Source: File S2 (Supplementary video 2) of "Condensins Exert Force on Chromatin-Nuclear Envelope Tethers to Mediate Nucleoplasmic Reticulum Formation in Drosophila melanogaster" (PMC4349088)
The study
The authors use the large, postmitotic polytene nuclei of Drosophila melanogaster third-instar larval salivary glands to ask whether chromatin compaction by the condensin II complex affects the shape of the nuclear envelope. Condensin II activity is raised by overexpressing one subunit, Cap-H2, from a heat shock-inducible GAL4/UAS system.

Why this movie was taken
It appears to be the control for live imaging of the envelope after Cap-H2 induction. Control glands were imaged in the same way but without heat shock, so Cap-H2 was not induced. Dissected, unfixed glands sit in PBS on a poly-L-lysine-treated cover slip. The single greyscale channel is GFP-Nup107, a tagged nuclear pore protein marking the nuclear envelope; chromatin is not labelled. Confocal z-stacks (2 µm steps) were taken every 3 min in 45 min sessions. It is unsure whether the movie shows one z-slice or a projection, and whether it covers exactly one full session. No clock or scale bar is visible in the frames supplied.

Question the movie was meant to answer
How do the shape and position of the nuclear envelope behave over time in living gland cells without heat shock?

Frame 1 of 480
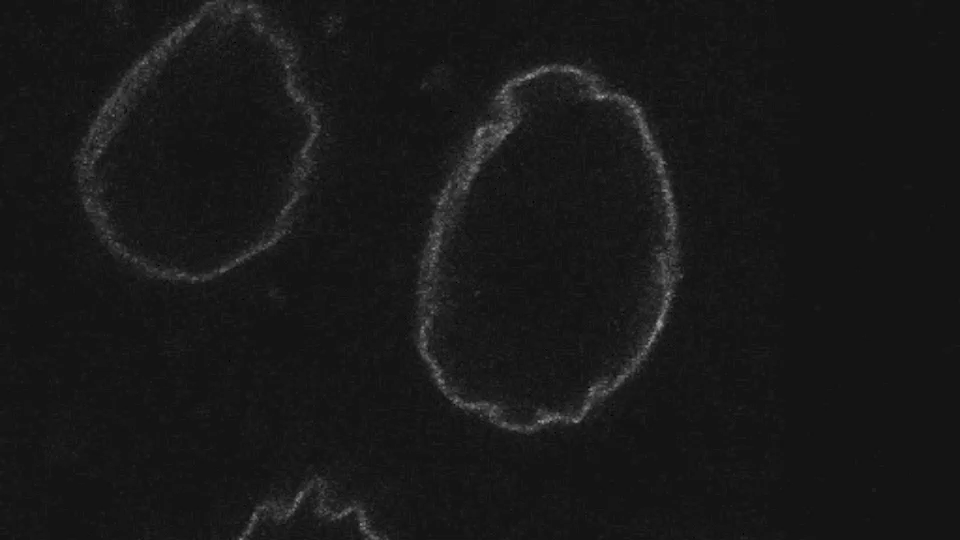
These are salivary gland cells that stopped dividing but kept replicating their DNA, so each giant nucleus holds polytene chromosomes of many aligned chromatid copies. A double membrane encloses them, perforated by pore complexes and backed by a lamina that also helps tether chromatin. Nup107 belongs to the pore's Y-complex scaffold, which is known from other work to be very stable in interphase, so GFP-Nup107 should trace the envelope's contour. Condensin II compacts chromatin; if that chromatin is tethered to the envelope, extra compaction could pull the membrane inward. Without heat shock, Cap-H2 should not be induced, so this gland shows how the envelope behaves at baseline.

At the start, the envelopes of three nuclei are continuous GFP-Nup107 rims around unlabelled interiors, with little signal in the cytoplasm, as expected if most tagged protein sits in pores. The envelopes are not perfectly smooth. The central, oval nucleus has a pronounced fold near one end and shallow ripples at the other, its neighbour is kinked along one side, and the partly visible third nucleus has a jagged edge. These folds could reflect slack membrane, normal chromatin tethering, leaky Cap-H2 expression or dissection stress; one frame cannot separate them. The broad stretches of rim probably mark envelope sloping through the optical section.

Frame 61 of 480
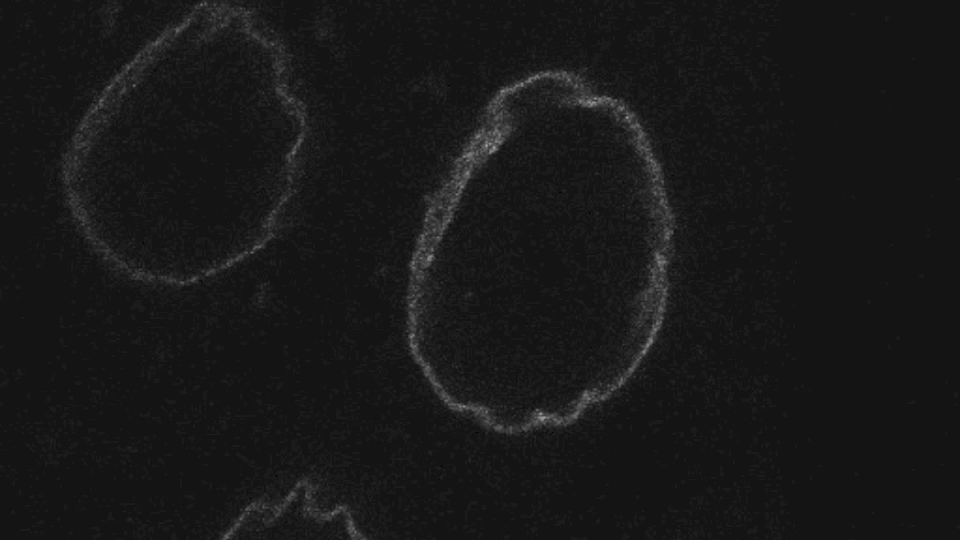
The envelopes largely hold their shape, as expected for a pore-studded membrane backed by a stiff lamina around chromatin that is not being compacted further. The ripples at one end of the central nucleus, its neighbour's kink and the third nucleus's jagged edge are all still recognisable. Each image is held on screen for 30 frames, probably one 3 min time point, so these folds last at least about 6 min; faster membrane flicker between images would go unseen, and persistence does not show what formed them.

All three nuclei shift slightly in the same direction, so the gland is probably drifting or relaxing on the cover slip rather than individual nuclei migrating. The central nucleus's deep fold becomes blunter where the GFP-Nup107 rim broadens. A shallow dent farther along that side appears in the single intermediate image and is gone in the next, while the neighbour's kink flattens and returns over the same two steps. A small focal shift through sloping, folded envelope could explain these matched reversals, so real local unfolding is not established. No envelope shows progressive infolding or collapse; the central outline is if anything about 3% wider, and the interiors remain free of obvious Nup107-labelled membrane.

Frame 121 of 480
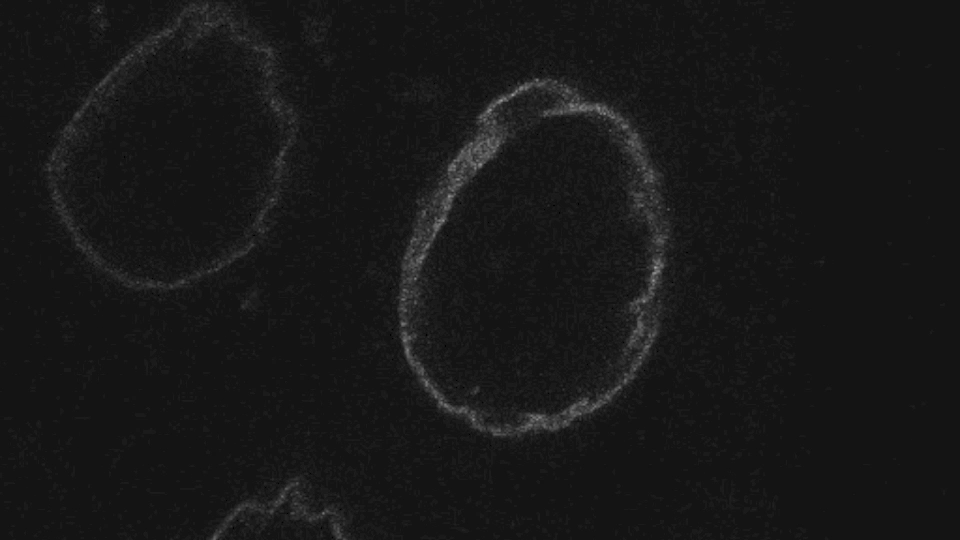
The envelope keeps its overall size and contour, so at baseline these nuclei show no sign of being pulled inward. The central nucleus still carries a lobe at one end, set off by creases on both sides. Its deep fold sharpens, then broadens again, while on the other side of the lobe a lip of GFP-Nup107-labelled envelope comes to extend farther across the base. The sharp fold's return supports the earlier reading that its blunting was a change of focal plane, with the section catching a crease in the envelope at different heights.

A small inward step appears along the opposite flank of this nucleus, and the ripples at the far end soften. These could be local flexing of slack membrane or sloping folds entering and leaving the section. The neighbour's kink again smooths and returns, and the third nucleus stays jagged. All three nuclei continue their small shared shift, which still fits whole-gland drift. The neighbour's rim dims but the central one does not, so depth is likelier than loss of pores.

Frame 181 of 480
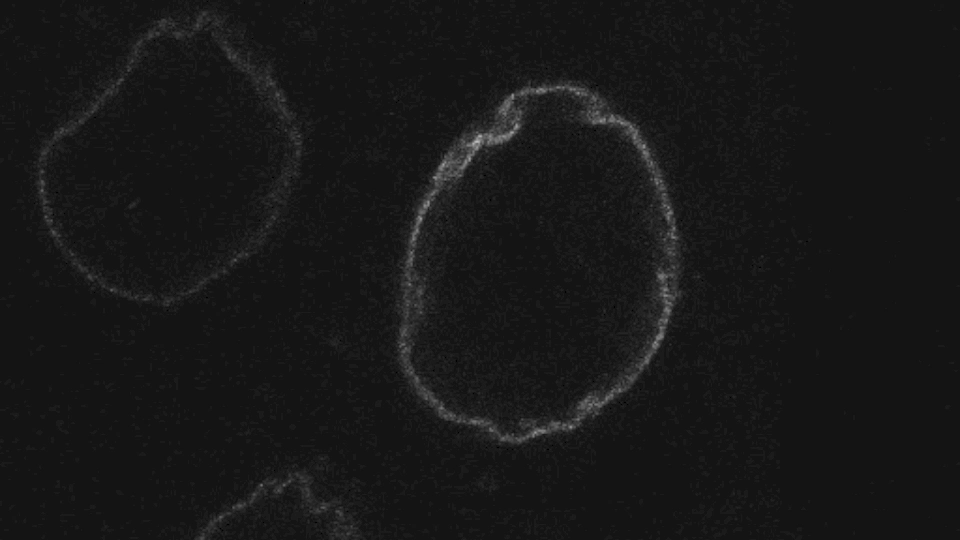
The envelopes remain closed and full-sized, but a different set of folds now comes into view, most abruptly late in the interval. In the central nucleus, the neck of the lobe reopens as the lip of envelope shortens, while the crease opposite sharpens into a hook. The inward step on its flank largely smooths out, so it was not the start of progressive infolding.

The neighbour loses the kink facing the central nucleus and gains a shallow concavity on its opposite upper flank. All three GFP-Nup107 outlines widen slightly, and the central nucleus's rim thins along much of its flanks. Together these changes suggest a section through a wider level, where the envelope stands more upright. Slight swelling in PBS is possible but would not by itself explain the exchange of folds, and real local bending, especially at the neighbour's new concavity, cannot be excluded. The outlines no longer shift uniformly, so simple sideways drift is not enough here; tilt or depth change probably contributes.

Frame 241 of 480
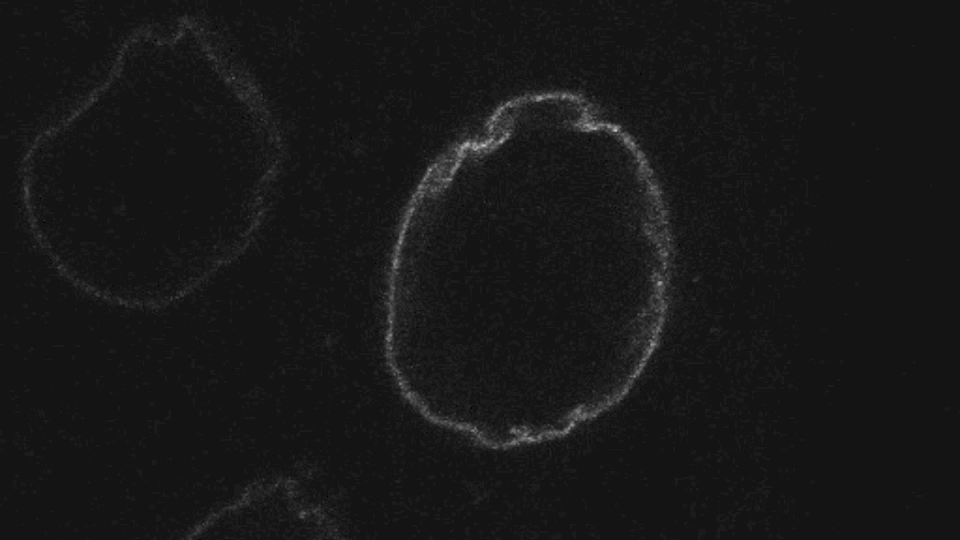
The envelopes keep their integrity, and a striking inward bend proves temporary. In the single intermediate image the central nucleus has a deep dent with a sharp corner on the flank facing its neighbour, roughly where a shallower dent passed in the first interval; its lobe blends into the outline and a longer lip of GFP-Nup107-labelled envelope runs inside. In the next image that flank is smooth again and the lobe is set off by nearly the same creases as before, so chromatin was not steadily pulling the membrane inward.

The third nucleus's jagged edge also smooths to a simple peak and then roughens again. Matched reversals in separate nuclei, and a dent recurring in one place, point to the section moving through fixed, folded envelope; brief real bending of the dented flank remains possible.

The neighbour's upper-flank concavity persists throughout, suggesting a lasting contour at this level. Once the dent is gone, the central outline is about 3% broader across and slightly shorter than when the interval began, so the earlier widening continues; slow swelling or rounding of the nucleus stays possible beside a changing section. All three nuclei resume a shared shift, mainly after the dent disappears, consistent with gland drift.

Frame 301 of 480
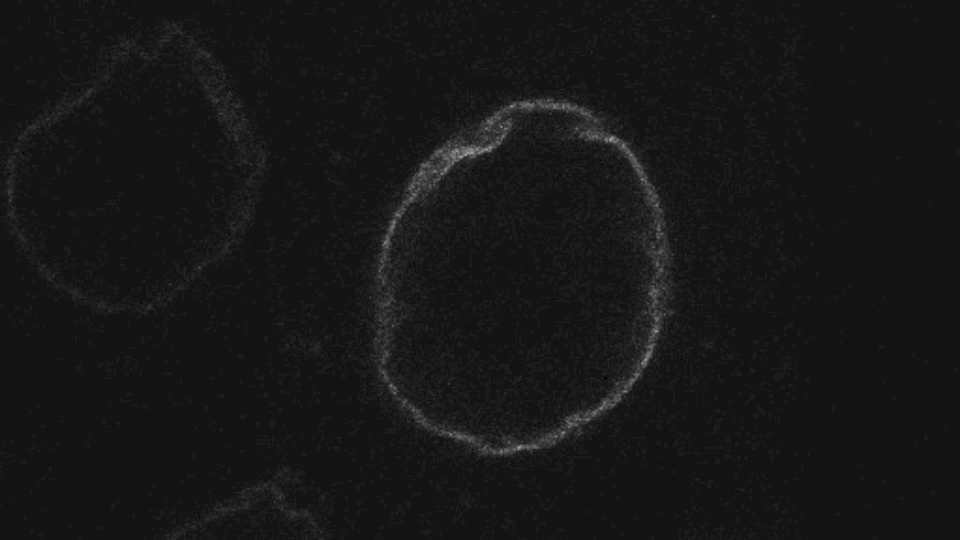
The central nucleus becomes rounder and smoother in outline, the opposite of what progressive inward pulling by compacting chromatin would produce: its envelope is about 2% wider than when the interval began, with no loss of section area. Its lobe, clearly set off at the start, now sits lower and blends into the envelope, and the fine ripples at the far end flatten to a nearly smooth curve. A shallow dent on the flank away from its neighbour appears in the intermediate image with a broadened GFP-Nup107 rim, then is gone, as expected for a sloping fold crossing the section.

The creases beside the lobe do not vanish: short inner lips of envelope persist at both, and one flank beside them becomes a broad band. The membrane there is probably still folded but cut more obliquely, though slight real relaxation of the lobe is possible.

The neighbour and third nucleus shift farther than the central one, so tilt or uneven gland relaxation fits better than pure drift. Their rims lose about a quarter of their brightness while their contours remain recognisable, and the central rim now dims too, by about 15%. Depth change probably still explains the difference between nuclei, with some bleaching perhaps affecting all three.

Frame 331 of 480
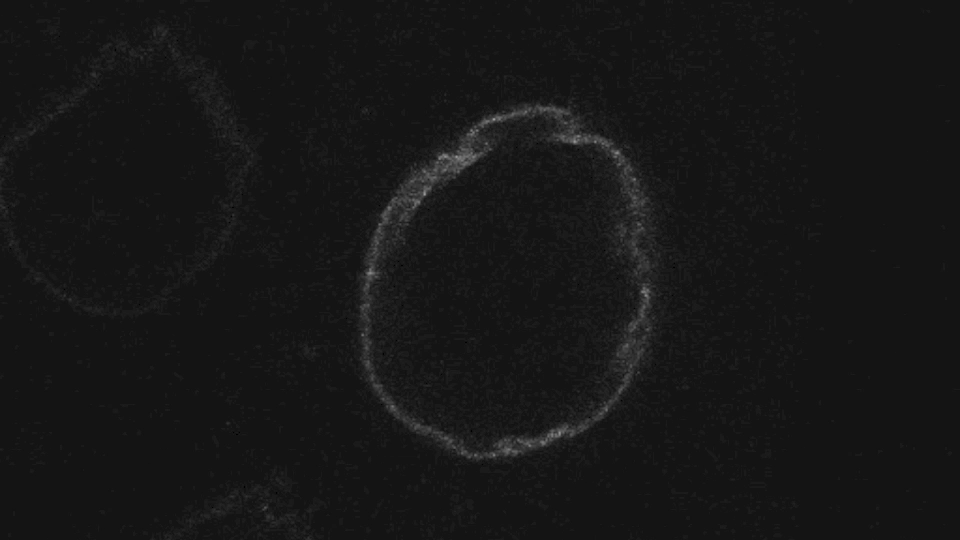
The central nucleus keeps its full size, and its lobe stands out again as the creases on both sides re-form, the one farther from its neighbour with a sharp overlapping lip of envelope. The earlier suggestion that the lobe might be relaxing is therefore weakened: the fold persisted and was probably just cut obliquely.

The flanks now trade appearance. The lower flank facing the neighbour tightens into a thin GFP-Nup107 rim, while the opposite flank turns broad and diffuse with a shallow undulation. This closely repeats the view seen one image before the last, midway through the previous interval, so the section has probably returned to an earlier level rather than the nucleus having rolled progressively. Real flexing of slack membrane there is possible, but the envelope does not fold deeply inward.

All three nuclei still drift the same way. The central outline moves at least as far as its neighbour's in this step, but a change of level through an obliquely lying nucleus would also displace its outline, so the jump need not be true travel. The neighbour and third nucleus dim by about a quarter and the central nucleus by less than a tenth. Depth probably accounts for that difference, perhaps with shared bleaching, yet the neighbour's peaked outline endures.

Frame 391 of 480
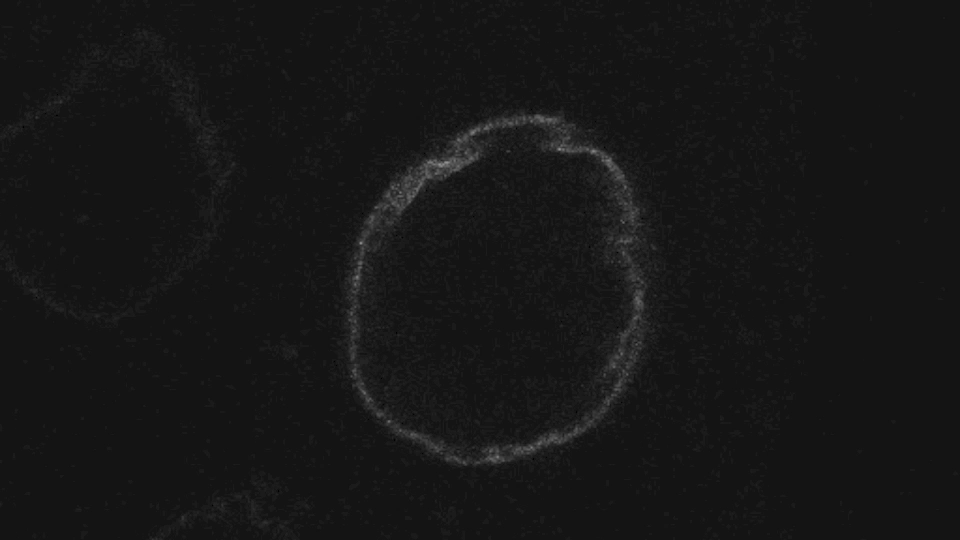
The envelope around the central nucleus stays closed and full-sized, and its folds again prove lasting. Midway, the lobe blends into the outline, the inner lip of GFP-Nup107-labelled envelope on the neighbour's side lengthens, and the lower flank below it turns diffuse. By the end the lobe is set off again, the sharp lip returns at the opposite crease and that lower flank is thin. This repeats the combination seen one interval earlier, so the section is probably returning to much the same level of a fixed, folded surface.

A small inward notch now interrupts the flank away from the neighbour, about where the undulation was. Envelope irregularities have come and gone along this flank before, so a stable fold re-entering the section is likeliest, though local flexing is possible.

The nuclei keep drifting together. The neighbour's facing side recedes more than its peak as its rim dims, which fits the section moving toward a narrower level of that nucleus better than real shrinkage, perhaps with bleaching.

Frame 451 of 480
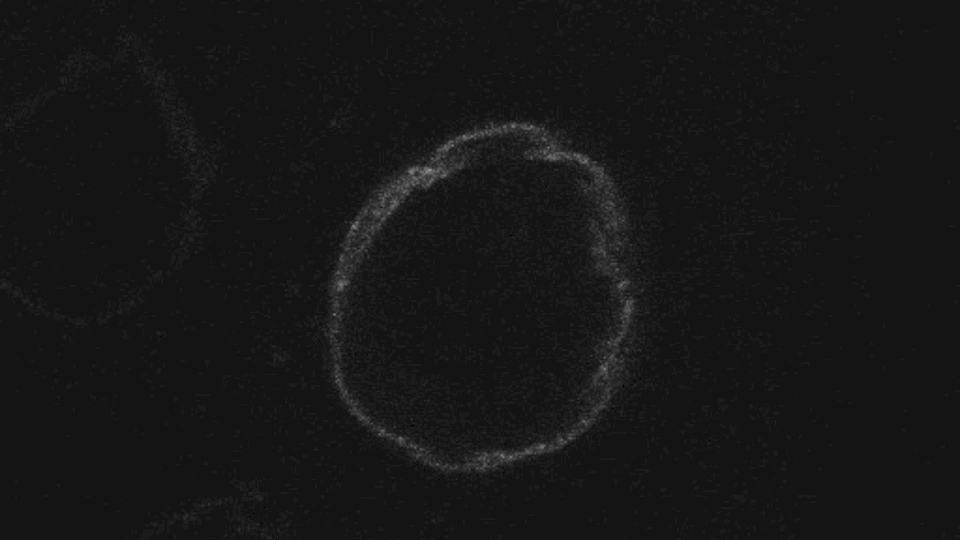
The central nucleus keeps its full size, so at baseline the envelope still shows no sustained inward pull. Midway, its lobe blends into a smoother outline, the inner lip of GFP-Nup107-labelled envelope on the neighbour's side lengthens, and the notch on the opposite flank disappears. By the end the lobe and its sharp far crease are back, largely repeating the previous interval's sequence. Such recurrence is better explained by the section alternating between levels of a stable folded surface than by membrane bending and recovering the same way each time.

When the similar view returns, the notch has become a broad, diffuse band ending in a step, and the band beside the lobe on the neighbour's side extends farther down. More sloping membrane probably lies in the section now, although slow local indentation at the step remains possible.

The three nuclei drift together again. The neighbour's rim fades further but keeps its peaked shape, consistent with depth change plus perhaps bleaching, rather than envelope breakdown.

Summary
Salivary gland nuclei enclose polytene chromosomes in an envelope supported by a lamina and tethered chromatin. GFP-Nup107, a pore-scaffold marker, traces that envelope as continuous rims throughout; the empty interiors fit a single thin section better than a full projection. The 480 frames hold only 16 images, each shown for 30 frames, which matches one 45 min session sampled every 3 min.

At frame 1 the central nucleus is oval, with a creased lobe at one end and ripples at the other. Its folds change between images, including a deep dent present only at frame 211. From frame 241 on, views mostly alternate: frames 271, 331, 391 and 451 resemble one another, as do 301, 361 and 421. A section alternating between levels of stable folds explains most reversals.

A slower trend lies beneath. By frame 451 this nucleus is about 20% wider and 5% shorter, its section area is about 14% larger, and its far-end ripples are nearly gone. It still widens when only similar views are compared, by about 7% from frame 271 to 451. The nuclei drift together. The neighbour's rim falls to about a fifth of its starting brightness and the third nucleus fades similarly, whereas the central rim fades only after about frame 241, so uniform bleaching alone is not enough; increasing depth is likely.

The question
The movie answers this partly. Without heat shock, the envelopes stay closed and show no sustained infolding or collapse: frames 1, 121, 241, 331 and 451 show an intact central rim with a recurring lobe. Shape is not fixed, however, because that nucleus becomes rounder and smoother, opposite to progressive inward pulling. Position changes too: the central nucleus moves by nearly a quarter of its length, in a direction broadly shared by all three, fitting gland drift or relaxation.

Hyperactive condensin II has been reported to remodel the envelope, and Cap-H2 depletion to enlarge nuclei (PMC4197639). In the study's two other movies nuclei do develop inward indentations, but the supplement text available here does not name their conditions. Focus changes, few nuclei, 3 min sampling and unlabelled chromatin limit the answer. Only the central nucleus remains well resolved to frame 451. The movie supplies a baseline but cannot by itself show what Cap-H2 does.

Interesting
1. The central nucleus rounds as its ripples flatten (frames 1 to 451). Slack envelope may be taken up by swelling in PBS, or the gland may relax; a slowly changing section could mimic either. I am fairly sure of the outline change, but unsure of its cause. Whole-nucleus volume and surface area from z-stacks, in media of different osmolarity, would separate these.

2. The lobe and its creases persist while the ripples fade. Tethered chromatin or local lamina structure may hold them, or basal condensin activity or leaky Cap-H2 may contribute. Persistence is likely, mechanism speculative. Chromatin and lamin labelling, driver-free controls and Cap-H2 depletion would test this.

3. Faint GFP-Nup107 patches lie outside the nuclei, for example near the neighbour in frames 1, 61 and 121, and are weaker in the images between, so they probably lie at one level. They could be annulate lamellae (stacked cytoplasmic membranes containing pores), aggregates, or other nuclei's envelopes grazing the section. Confidence is low. Deeper stacks, co-labelling of other nucleoporins and electron microscopy would distinguish them.

